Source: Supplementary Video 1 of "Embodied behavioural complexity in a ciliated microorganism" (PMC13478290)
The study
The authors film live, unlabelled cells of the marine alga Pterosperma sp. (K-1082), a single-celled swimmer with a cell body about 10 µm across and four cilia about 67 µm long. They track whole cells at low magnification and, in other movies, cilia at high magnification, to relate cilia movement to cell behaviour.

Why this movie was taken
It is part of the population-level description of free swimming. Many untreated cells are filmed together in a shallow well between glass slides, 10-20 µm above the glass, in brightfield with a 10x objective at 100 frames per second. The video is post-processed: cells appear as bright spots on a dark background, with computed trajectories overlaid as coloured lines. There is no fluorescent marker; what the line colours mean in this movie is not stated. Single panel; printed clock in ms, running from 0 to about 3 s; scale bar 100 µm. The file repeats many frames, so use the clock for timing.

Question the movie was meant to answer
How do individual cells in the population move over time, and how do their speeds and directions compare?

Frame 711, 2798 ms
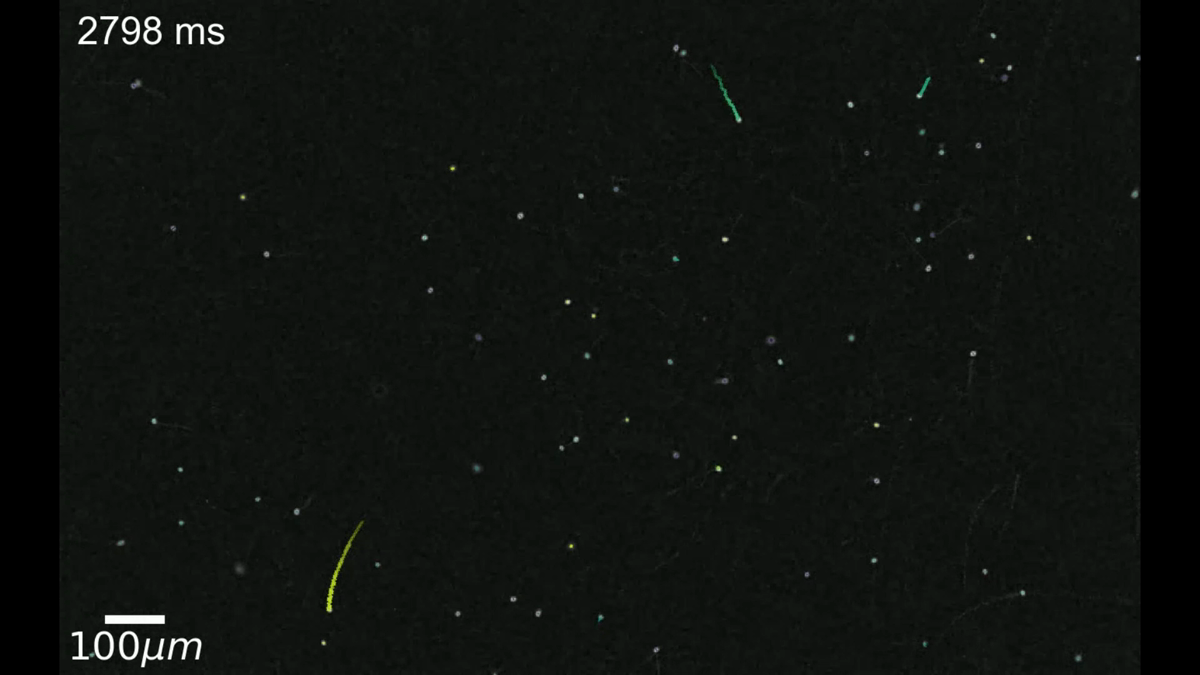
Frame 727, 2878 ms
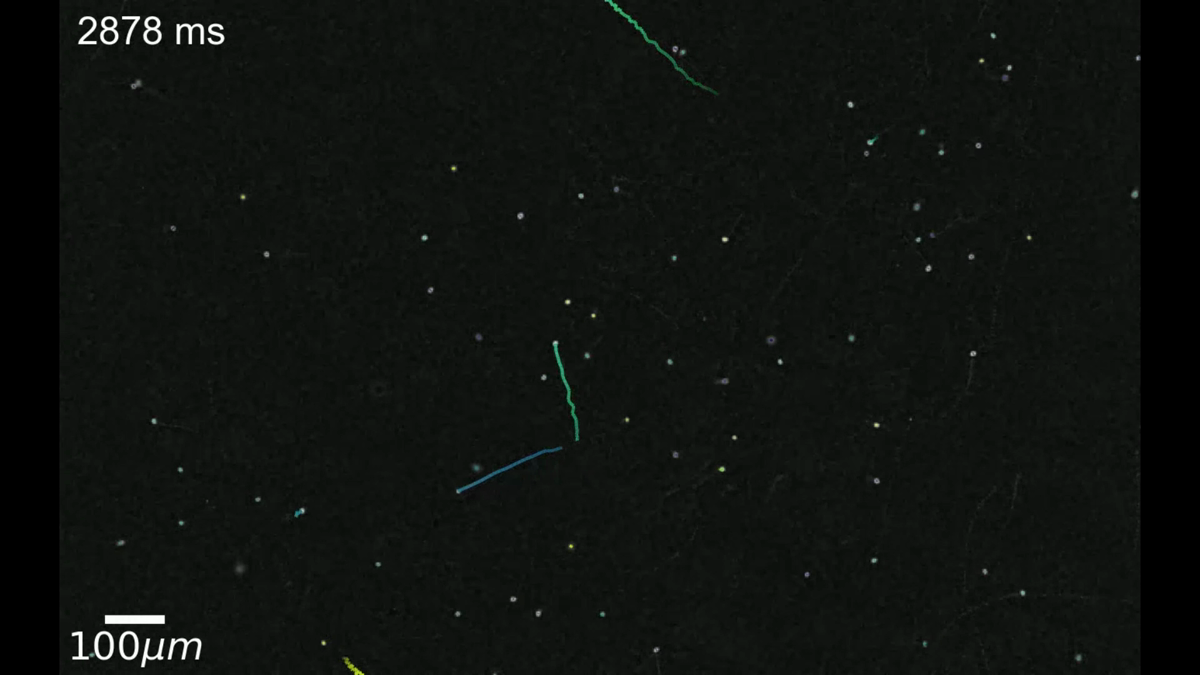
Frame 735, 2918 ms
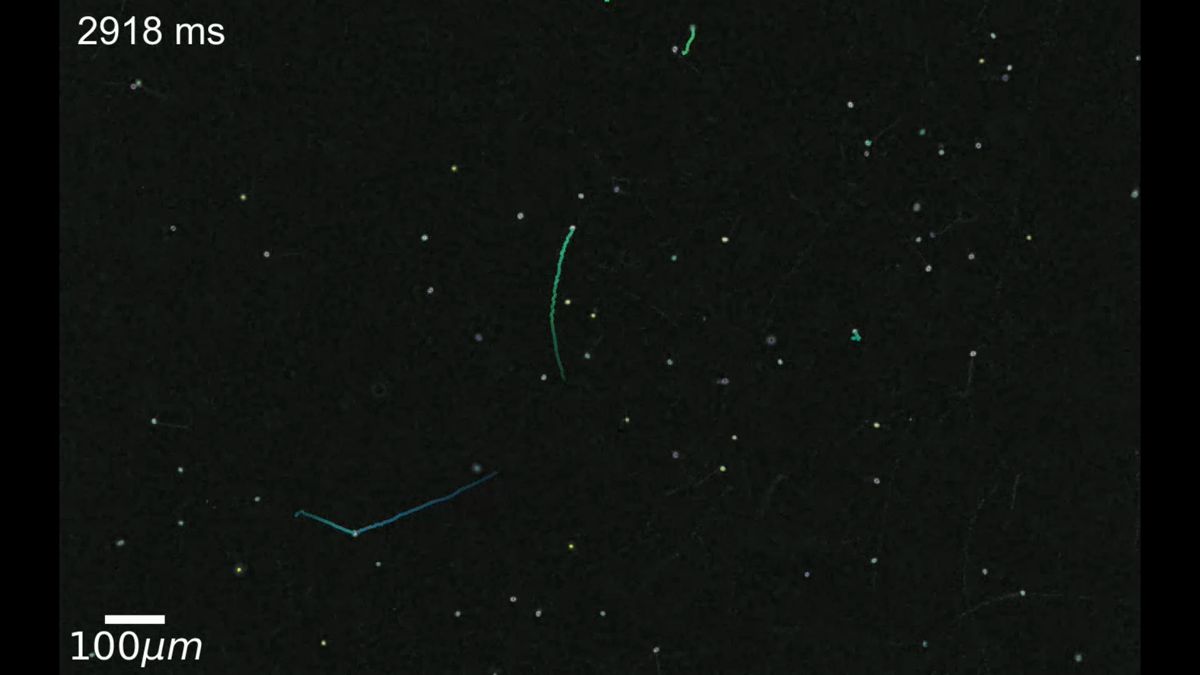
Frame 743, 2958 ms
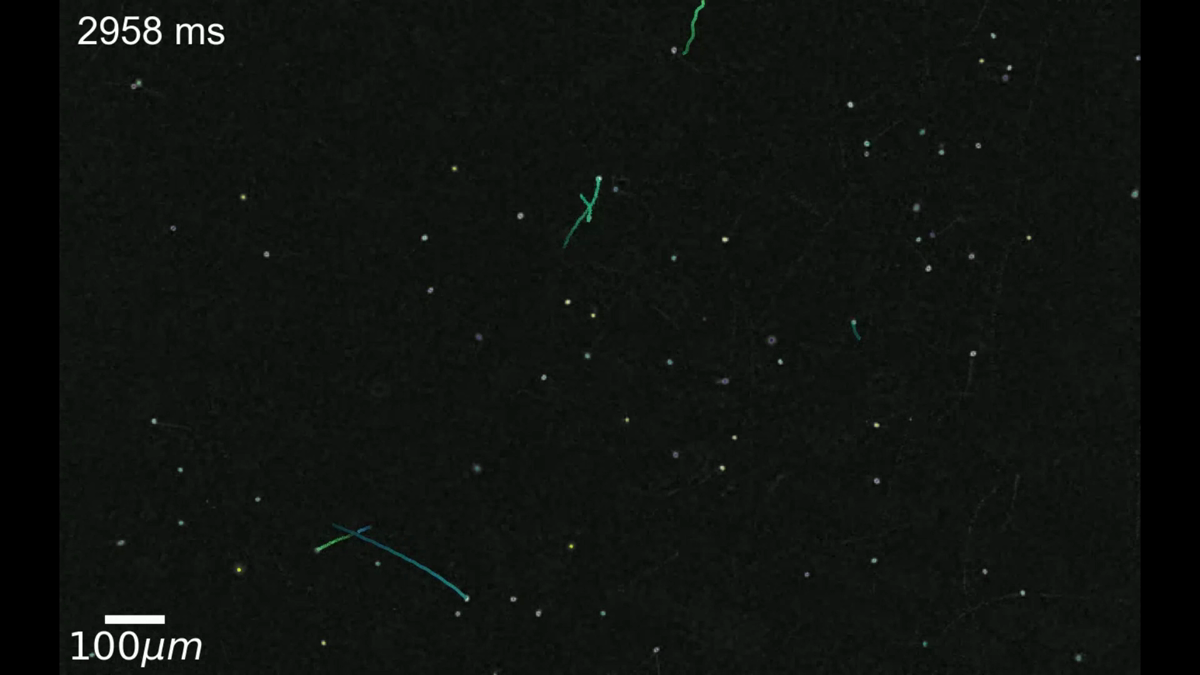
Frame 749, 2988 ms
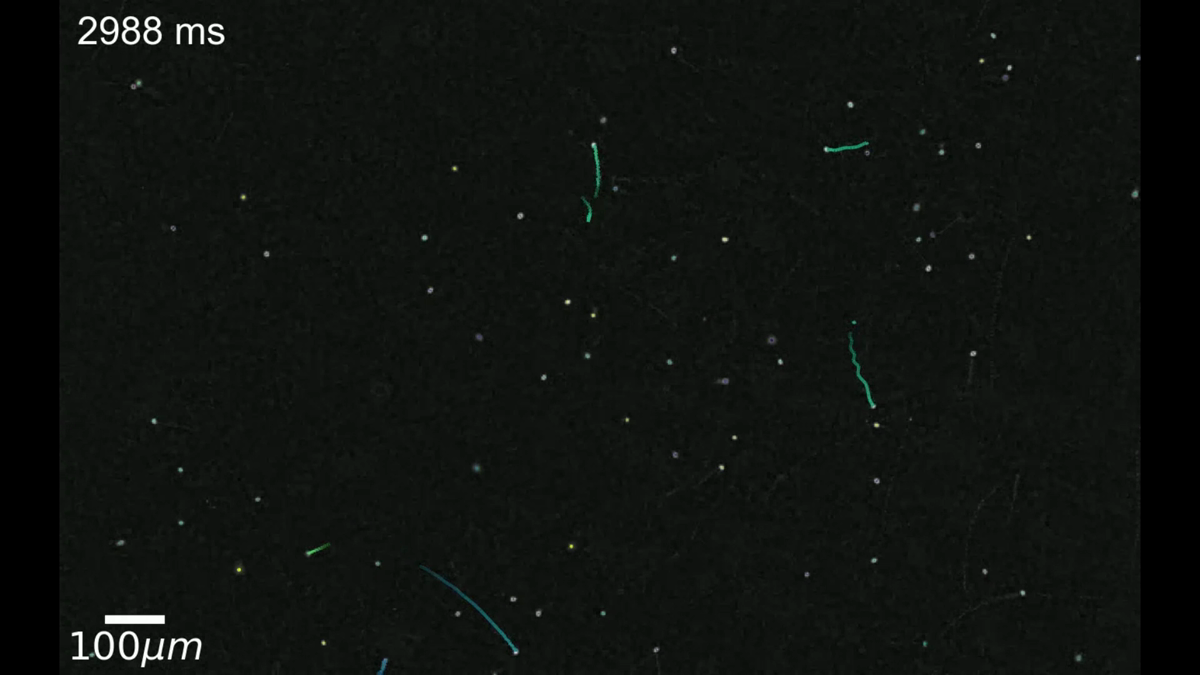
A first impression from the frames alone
Two long-resting neighbours launch within the same displayed step on headings about 100 degrees apart. Shown: both hold place until after clock 2848 ms, and both are running by 2858 ms at near 7 mm/s by the clock. No visible swimmer is close. Known: the spacing is well within the 67 µm cilium length. Inference: the first stroke of one cell may have triggered the other by touch or flow, so a start could pass from cell to cell. Coordinated starts after a long shared rest are harder to dismiss as coincidence than starts after passes. A hidden out-of-focus swimmer or a local disturbance could also have set off both.

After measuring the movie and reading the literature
Two linked resting algae leave together, once
In one of 11 close pairs of resting algae, two cells joined by what looks like a thin cilium left in the same movie frame, which fits one disturbing the other by touch, but the printed clock seems to run about ten times too fast and which cell moved first cannot be told.

Not testable here: which cell moved first, and whether linked pairs start together more often than unlinked ones. Only one clearly linked pair left during the movie, so cause and mechanism remain open.

What is seen is firm. Two resting Pterosperma cells 28 µm apart hold their places to frame 721 and by 723 have moved 35 and 45 µm on headings about 100 degrees apart. The frames are distinct, so this is no splice.

The timing claim must be narrowed. The printed clock gives about 7 mm/s and rests of about 5 s. The paper gives a mean swim speed of 646 µm/s and rests of 58 s. At 0.1 s per displayed frame the movie gives 0.6-0.7 mm/s and 53 s. Together therefore means within about 0.1 s, after roughly 29 s of shared rest.

The first reader guessed touch or flow. A thin line joins the two bodies for most of the movie, bends in the last frame before launch and is gone afterwards. Its length suits a 67 µm cilium, but that it is a cilium is inference.

The counts cut both ways. Of 11 close pairs with a departure, only this one left in the same frame, and it alone shows a clear unbroken line. Shuffling departure times gives p = 0.007, or 0.0014 for the closest pairs, but 0.084 if two frames of lag are allowed; all are post hoc on one event. Three other close pairs have a weaker line signal and did not start together, so on a loose criterion the score is 1 of 4.

A shared disturbance is not excluded. Six of 30 starts fall in the last 11 displayed frames (scan p = 0.076). Yet none of the four other resting cells within 200 µm left within 10 frames, and no moving trail was within about 400 µm. Flow alone is less likely: a swimmer passing about 32 µm away some 3 s earlier started neither cell. Nor is a close pass generally enough: at most 3-5 of 37 were quickly followed by a start, and the supplement says passing cells can disturb a stopped cell without starting it.

The paper's figures of this experiment plot no pair behaviour. The nearest known result, in Pyramimonas octopus, is a resting cell triggered when a swimmer touches one flagellum. What is left as new is one pair of resting, apparently linked Pterosperma leaving together. I put contact coupling at about 60%; the authors' 2.5 min recordings at 100 fps could decide it.

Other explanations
1) Coincidence, about 15%. For: one event chosen after viewing; 10 of 11 close pairs do not co-start; p rises to 0.084 with two frames of lag. Against: same-frame permutation p 0.007, 0.0014 for the closest.
2) Shared disturbance or unseen out-of-focus swimmer, about 20%. For: starts bunch at the end, 6 of 30 in the last 11 frames (scan p 0.076), including one two frames later about 450 µm away; slow or untracked bodies would be missed by the trail test. Against: none of 4 other resting cells within 200 µm left in the next 10 frames; the permutation already keeps the bunching; at least one of the late starts, (581,196), followed a swimmer's arrival.
3) Flow coupling without touch, about 5%. For: 28 µm spacing. Against: a swimmer passing about 32 µm away some 3 s (corrected) earlier started neither cell.
4) Splice, repeated frame or tracking artefact: rejected.
Touch is not a reliable trigger: of 37 close passes of moving trails (within 40 µm), 5 were followed by a start within 8 frames, at least 2 of them the cell's own trail.

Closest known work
Nearest: PMC7616082 (keyword passages opened), Pyramimonas octopus: a swimmer colliding with a resting cell triggers a shock; contact with one flagellum suffices above a threshold (no shock at 3.0 pN or less, shock at 6.6 pN or more), with order 10 ms transduction. Same: touch by another cell activates a resting prasinophyte. Differs: species, shock rather than Stop-to-Swim, and the toucher is a swimmer.
PMC7017343 (passages opened): pipette contact can start quiescent flagella of quadriflagellates. Differs: artificial stimulus.
PMC13478290 (source, opened): passing cells may disturb a Stop cell without starting it.
PMC9683786 (passages opened): nothing relevant found.
PMC10206458 (search opening only): Paramecium reacts to about 10% of obstacle contacts, many with delay.
Left as new: one Pterosperma pair, both long at rest and apparently linked, leaving together. Hydrodynamic trigger waves (Mathijssen 2019) seen only as a citation in a check.

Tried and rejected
Annulus activity before launch: no precursor. Filament centroid as first-mover test: noisy, one measure undefined. Swimmer-proximity enrichment (9 of 29 against about 1.6% null): about half proved to be the departing cell's own trail, so not used. Sub-frame order from trail ends: thresholded tail fades with colour; first-step lengths (0.55 and 0.63 of the next step) do not resolve order. The filament was first compared over mixed time windows and redone over the 60 frames before departure; the earlier statement that other bridged pairs were "not clean" is replaced by the 1 of 4 count. Departure counts differ by filter: 34 of 79, 30 of 79 after dropping the earliest, 30 of 75 after dropping the edge. Checks used 1.54 µm/px; distances quoted here are corrected to 1.667.

